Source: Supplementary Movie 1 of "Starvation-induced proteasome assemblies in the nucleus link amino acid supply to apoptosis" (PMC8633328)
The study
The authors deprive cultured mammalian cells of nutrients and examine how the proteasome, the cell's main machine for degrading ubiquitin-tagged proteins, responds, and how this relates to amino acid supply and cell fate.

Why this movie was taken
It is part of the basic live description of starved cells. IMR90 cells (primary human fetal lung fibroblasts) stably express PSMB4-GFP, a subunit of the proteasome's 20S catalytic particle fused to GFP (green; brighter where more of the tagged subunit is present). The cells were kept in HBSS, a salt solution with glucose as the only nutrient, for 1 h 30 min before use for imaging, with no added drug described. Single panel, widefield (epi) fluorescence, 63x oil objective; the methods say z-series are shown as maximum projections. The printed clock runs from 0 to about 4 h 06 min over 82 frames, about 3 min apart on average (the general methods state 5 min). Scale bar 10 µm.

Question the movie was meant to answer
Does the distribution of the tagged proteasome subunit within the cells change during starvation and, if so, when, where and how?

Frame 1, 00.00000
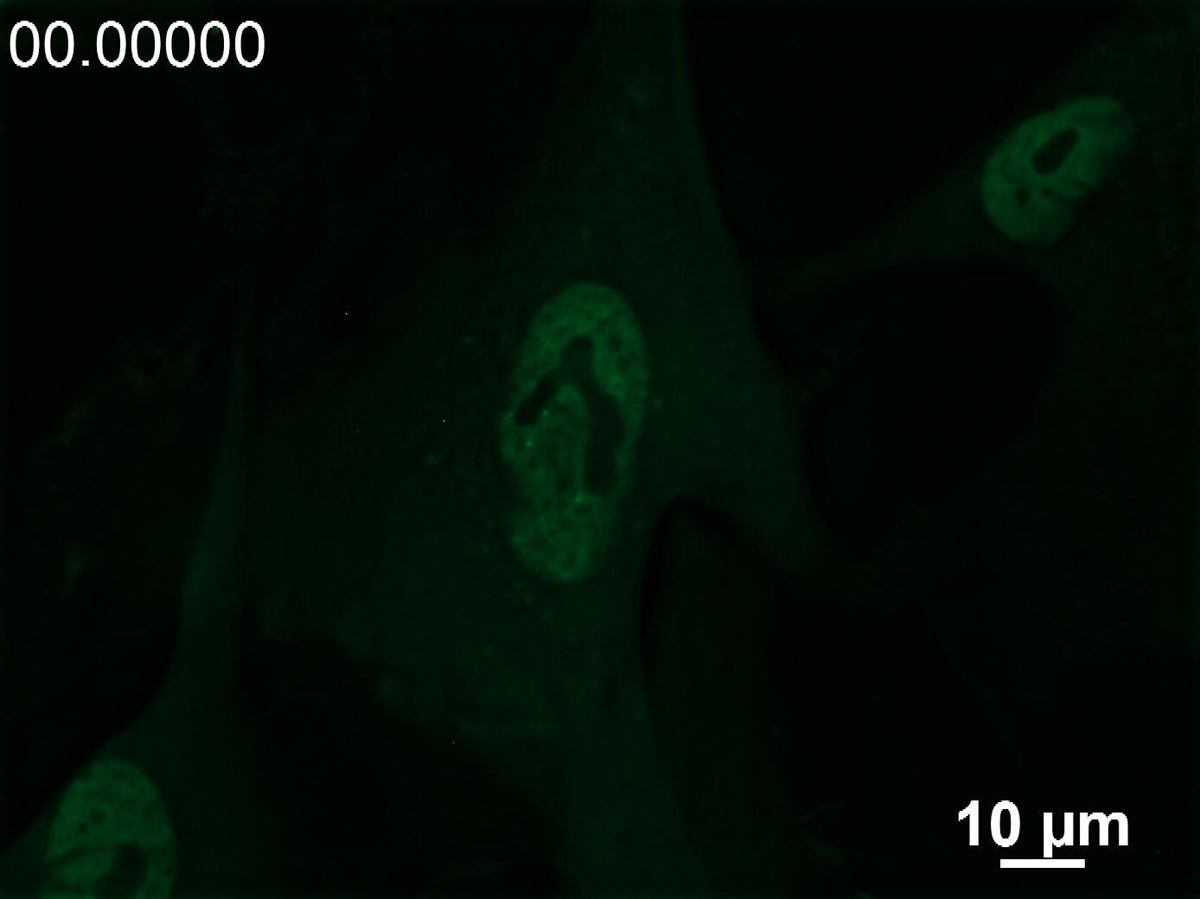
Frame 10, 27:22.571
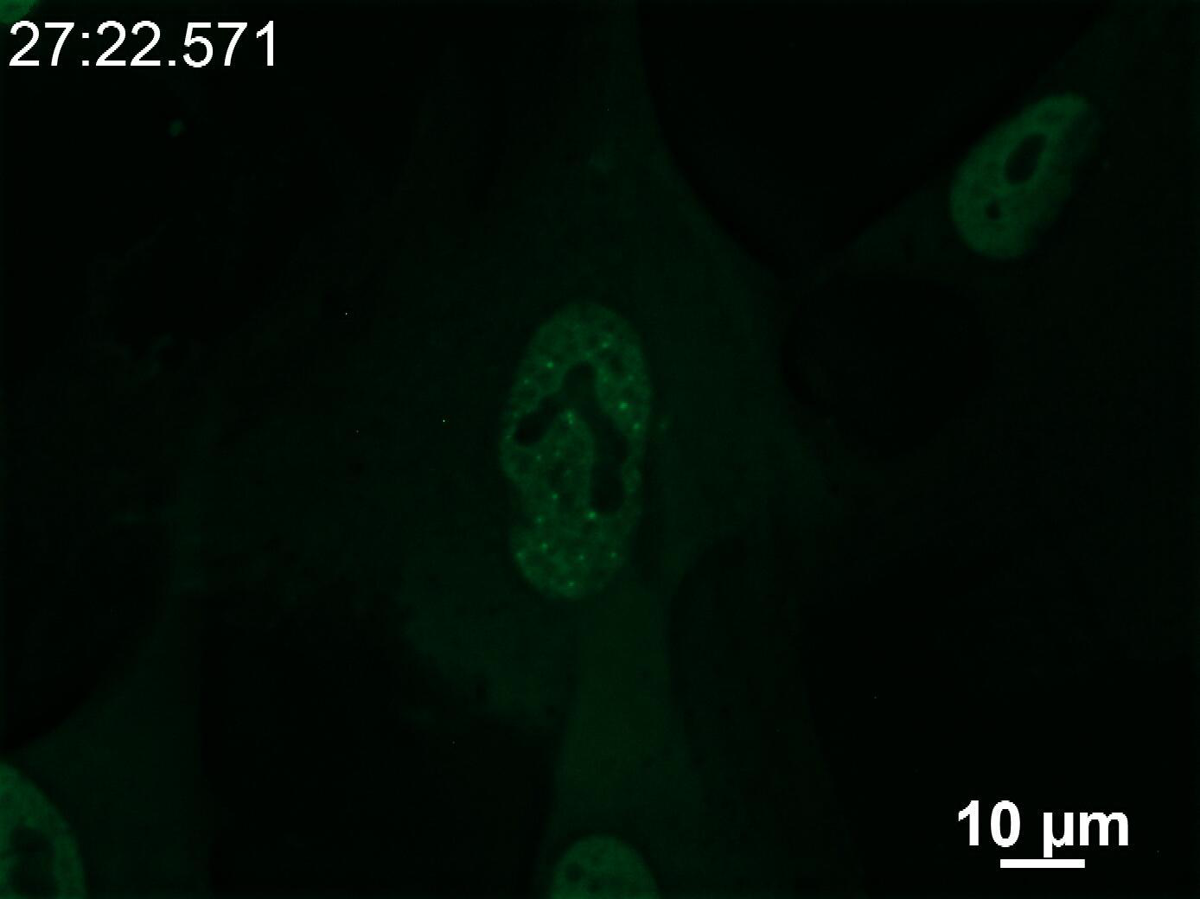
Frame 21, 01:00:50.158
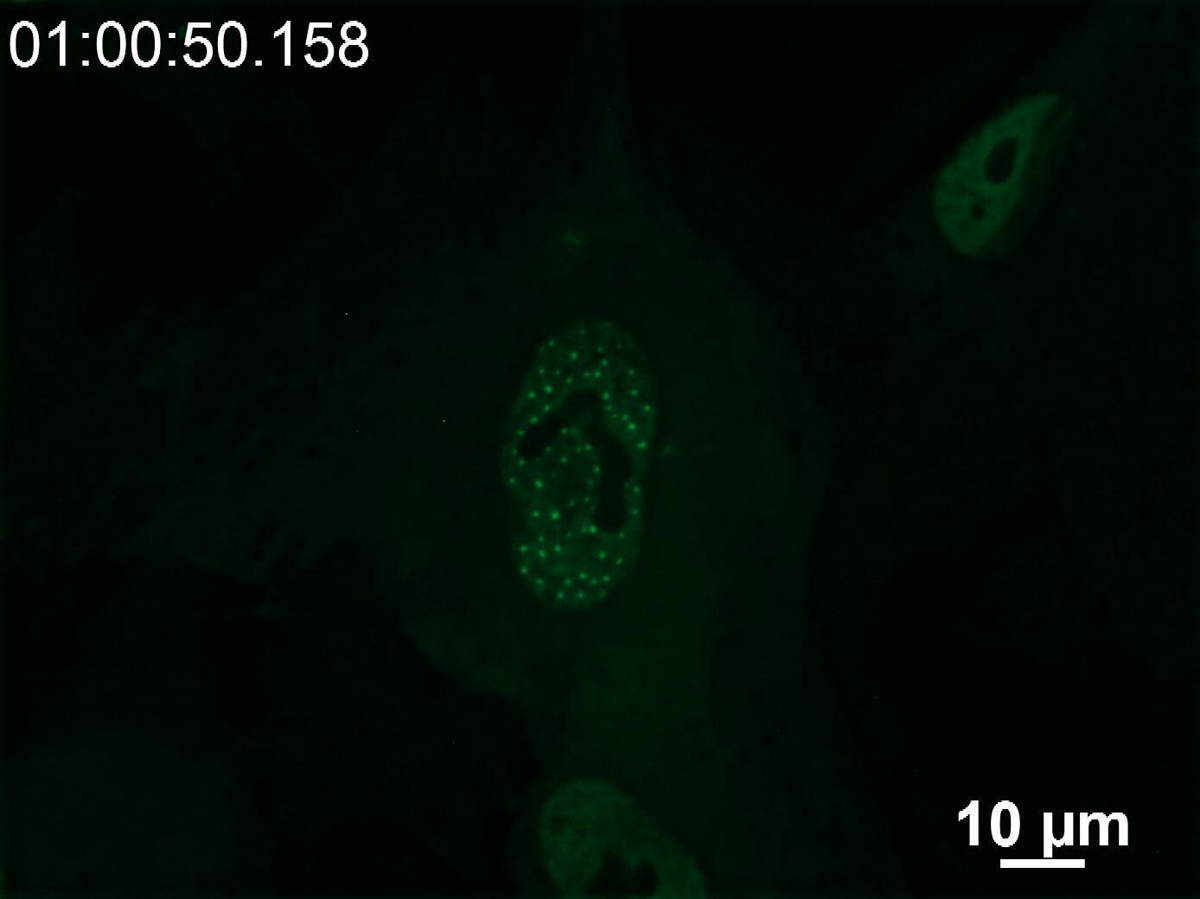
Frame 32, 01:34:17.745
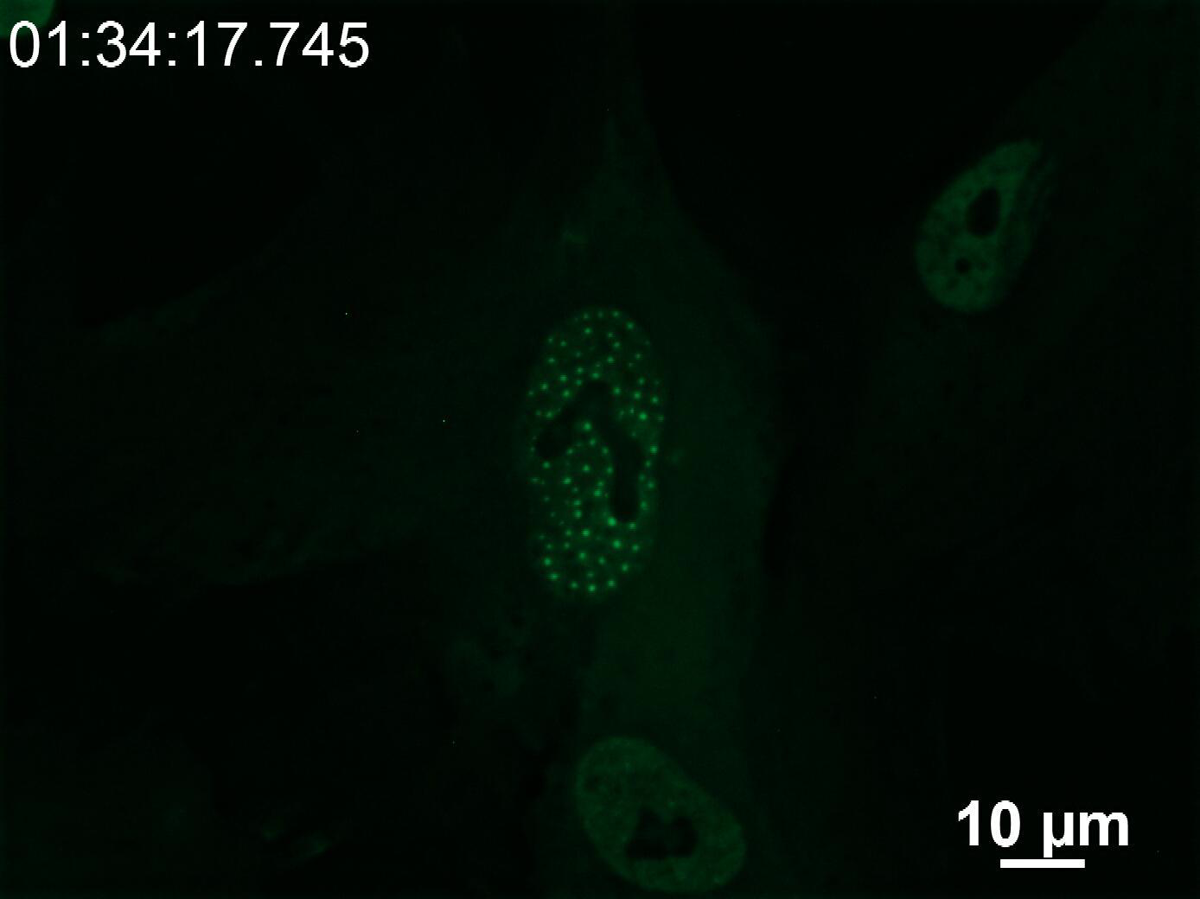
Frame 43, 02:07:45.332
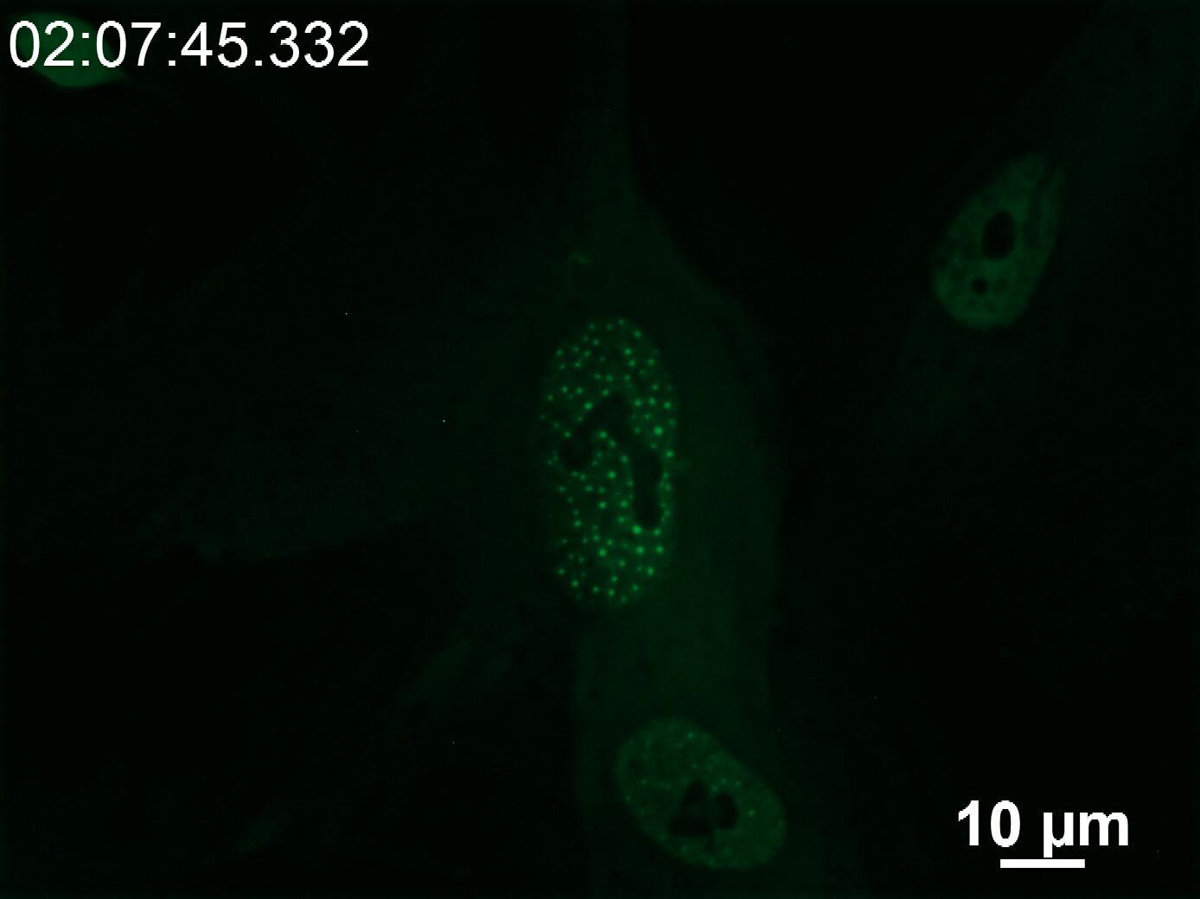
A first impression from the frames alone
Response order follows nuclear size: largest nucleus first, smallest never. The central nucleus is clearly the largest, about 35 by 17 µm by the scale bar, and has one very large nucleolus. It forms foci first and most densely. The lower nucleus is smaller, starts about 80 min later and forms fewer foci. The right-hand nucleus looks smallest and never responds. The notes attribute the stagger to amino acid reserves or substrate load and do not consider nuclear size. In primary IMR90 cultures, a large nucleus with a large nucleolus can mean a senescent, tetraploid or G2 cell. My inference is that cell-cycle or senescence state, or the total nuclear pool of proteasome and ubiquitinated substrate, sets the threshold. Three nuclei can fall in this order by chance.

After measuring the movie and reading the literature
Nuclear size and proteasome clustering: three cells, unproven
In this one field the largest of three nuclei formed starvation-induced proteasome clusters first and the smallest formed none while filmed, but three cells cannot establish a rule, one clear pair in a second movie goes the other way, and the paper already plots ordinary cell-to-cell asynchrony.

The test this claim needs, nuclear volume and cell-cycle or senescence state against onset in many cells, cannot be run on these movies. What can be checked is the order in three nuclei of one field.

When fibroblasts are starved of amino acids, proteasomes gather into bright nuclear foci (SIPAN). The first reader noticed that the biggest nucleus did so first, a mid-sized one later and the smallest not at all. The order is in the pixels, 3 of 3. The central nucleus covers about 470-500 µm2, the lower about 260-280, the right about 150-200. Foci rise in the central nucleus at about 18-27 min, in the lower at 82-110 min, and no discrete foci appear in the right one, although its nucleoli stay sharp for most of the movie.

Several details weaken the reading. Foci density in the lower nucleus nearly catches up, about 16 against 19 per 100 µm2, though its foci stay dimmer, and its nucleolus takes the same share of the nucleus as the central one's. The right nucleus is tilted and folded, so its area understates its volume. A fourth nucleus, cut by the edge but about as wide as the central one, had no foci when the central had 25. Nuclear PSMB4-GFP concentration does not sort the cells.

Movie 11, in chloroquine, is the only other movie where onset can be compared. One pair is clearly contrary: a nucleus of 181-195 µm2 stays nearly free of foci while a 138-158 µm2 neighbour forms them. The first responder, however, was equal to or slightly larger than the poor responder at its onset, so this is not a full reversal. By eye, Movie 5 favours size, Fig. 1f does not, and Movie 4 is neutral.

The paper already plots the stagger. Fig. 5a shows roughly 8% of cells positive at 2 h, 45% at 4 h and 70% at 6 h. As the movie spans about 1.5-5.6 h, one early, one late and one still-negative cell is unsurprising, and 'never' is where recording stopped. Amino acid supply shifts the positive fraction (Fig. 9); that it sets each cell's timing is inferred. Senescence is a poor accelerator: the authors told reviewers that foci formation becomes compromised near senescence.

I conclude that the order is seen in three nuclei, that its cause is untested, and that chance within known asynchrony is most likely (about 75%). A modest volume or ploidy effect remains possible (about 12%).

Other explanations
1. A weak effect of nuclear volume or total proteasome/substrate pool, about 13%. For: Movie 1, 3 of 3; Movie 5 smallest nucleus weakest; Movie 11 first responder not smaller at its onset. Against: the right/lower pair in Movie 11 (chloroquine and cell rounding could distort it); Fig. 1f; the wide edge nucleus without foci while the central had 25. PSMB4-GFP concentration does not sort the cells, but a total-pool effect is not excluded by that.

2. Senescence speeds the response, about 2%. Against: the authors tell reviewers SIPAN formation becomes compromised with cell expansion, 'probably due to alteration of cell metabolism in cells approaching senescence'; this is a statement without shown data. No marker here.

3. G2 or tetraploid state, about 5%. Untested. The central area is about 1.8 times the lower, but flattening can do that too.

4. Another cell trait such as spreading, about 5%. Ring signal ranks the same way (16-19 central, 15-17 lower, 8-12 right), so it fits equally well.

5. Focus, tilt or bleaching: rejected as the cause of missing foci before about frame 65; tilt does bias the right nucleus's area.

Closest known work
PMC8633328 (source; opened): same cells and foci, asynchronous kinetics and heterogeneous foci number plotted. Left over as unreported in what I read: the comparison of nuclear size with onset, for which there are only three ranked cells. This is the only paper opened.
From search abstracts only, not opened: PMC5496614, senescent fibroblasts keep mTORC1 active and resist amino acid starvation, no proteasome foci; PMC8467775, nuclear proteasome foci under hyperosmotic stress; PMC11084437, stress-induced proteasome translocation in cardiomyocytes; PMC11573347, droplet size distribution and protein concentration.
Four searches returned no paper linking nuclear size to starvation-induced proteasome foci; a limited search.

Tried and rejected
A global-threshold segmentation returned nothing. Threshold trackers merged or clipped the central and lower nuclei after about frames 31-46; those rows are not used for size. Marker watershed fixed the lower nucleus but clipped the central one from frame 26, so late central areas are not quoted. My first draft called Movie 11 a full reversal; rereading a check shows only one clear contrary pair, so that is withdrawn. Focus loss as the cause of the right nucleus's silence was rejected, and GFP concentration as the sorter. The upper-left bright object is hidden by the clock and was left out. DIC did not allow volume or cell-cycle staging. Movies 4 and 5 and Fig. 1f were judged by eye, not measured; the call budget was spent.

